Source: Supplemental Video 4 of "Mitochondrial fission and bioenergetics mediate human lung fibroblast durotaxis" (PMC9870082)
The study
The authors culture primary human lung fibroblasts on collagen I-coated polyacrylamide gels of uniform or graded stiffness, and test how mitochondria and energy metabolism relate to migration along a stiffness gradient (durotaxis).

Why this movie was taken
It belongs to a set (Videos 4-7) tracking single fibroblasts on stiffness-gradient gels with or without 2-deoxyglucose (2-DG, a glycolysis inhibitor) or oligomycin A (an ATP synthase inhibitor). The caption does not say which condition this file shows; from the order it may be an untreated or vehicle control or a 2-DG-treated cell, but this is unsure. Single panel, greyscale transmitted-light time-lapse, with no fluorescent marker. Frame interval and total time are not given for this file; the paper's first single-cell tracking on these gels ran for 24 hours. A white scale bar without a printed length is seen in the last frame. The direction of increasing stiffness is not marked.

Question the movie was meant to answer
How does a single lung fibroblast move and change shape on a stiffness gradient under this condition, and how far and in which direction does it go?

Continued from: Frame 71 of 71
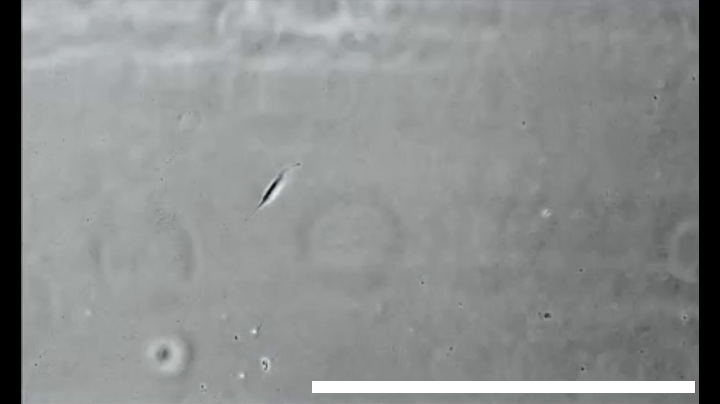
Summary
The fibroblast crawls by extending its front, probably through actin assembly and new adhesions, while contraction draws in its body and rear. Real times are unavailable, so frame numbers serve; the file holds 14 distinct recorded moments, each shown for about five video frames. The cell starts as a slim spindle and polarises by frame 7. By frame 12 it pulls in its tail and forks its front, and by frame 17 one prong has won. Between frames 17 and 37 it crawls in steps with front and rear mostly matched, and turns. At frame 38 its tail collapses, shortening it by about a fifth, and at frame 43 it takes one more matched step. From then on its body advances less than half as far per step, while its front extends (by frame 54), is partly lost (by frame 58) and is rebuilt and extended (63-68). The thick rear of the body stays put until about frame 62 and then follows, leaving a thin thread, probably a retraction fibre, on the gel behind. From frame 43 to 71 the cell therefore lengthens by about a half if that thread is counted, but only by about a quarter without it. It keeps one polarity and never divides, rounds up or resolvably spreads a broad lamellipodium.

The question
The movie answers this partly. Movement and shape are clear: frames 1, 16, 43, 54 and 71 show a persistent spindle that moves its body roughly 1.1-1.2 starting cell lengths, about one fifth of the unlabelled scale bar. Around four fifths of that travel is done by frame 43, in 8 of the 13 steps; later steps are smaller, with the front reaching out more than the body follows. Its heading stays away from the round, haloed object and swings about 20-25 degrees toward one side, then holds. Distance in micrometres and speed cannot be given without the bar length and frame interval. Because the gradient is unmarked, the movie does not show durotaxis; without a known condition or a comparison cell of known condition, it says nothing about 2-DG or oligomycin.

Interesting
1. The cell slows after frame 43, assuming equal time between recorded moments, and its front becomes less steady. Its adhesions may have strengthened, perhaps on stiffer gel, its new front adhesions may fail more often, or contractility may have fallen. I am fairly confident of the slowing, but not of its cause; a held rear alone does not explain it, because the thick rear moves again in the last two steps. Paxillin imaging with traction force microscopy and local stiffness measurement would separate these.

2. The cell turns once and keeps its new heading, after resolving a forked front (frames 12-17). Fork choice could be a point where stiffness steers it, but the winning prong lay nearer the old path and the turn was spread over several steps, during and after the fork, so confidence is low. Scoring many forks against a mapped gradient, with uniform gels as control, would test this.

3. The cell migrates as a narrow spindle without a resolved broad lamellipodium. Very soft gel is an unlikely reason, since human lung fibroblasts on collagen-coated polyacrylamide do not elongate at 1 kPa and become more spindle-shaped, though also more spread, as stiffness rises (PMC5430127). Strong contractility or little branched actin at the front are other possibilities: fibroblasts lacking the WAVE complex can move with a single thin pseudopod, more often on collagen than on fibronectin (PMC7407199). Thin lamellae may also be missed at this resolution. Confidence is moderate for shape, low for cause. Higher-magnification actin imaging, a Rac biosensor and gels of known stiffness would help.

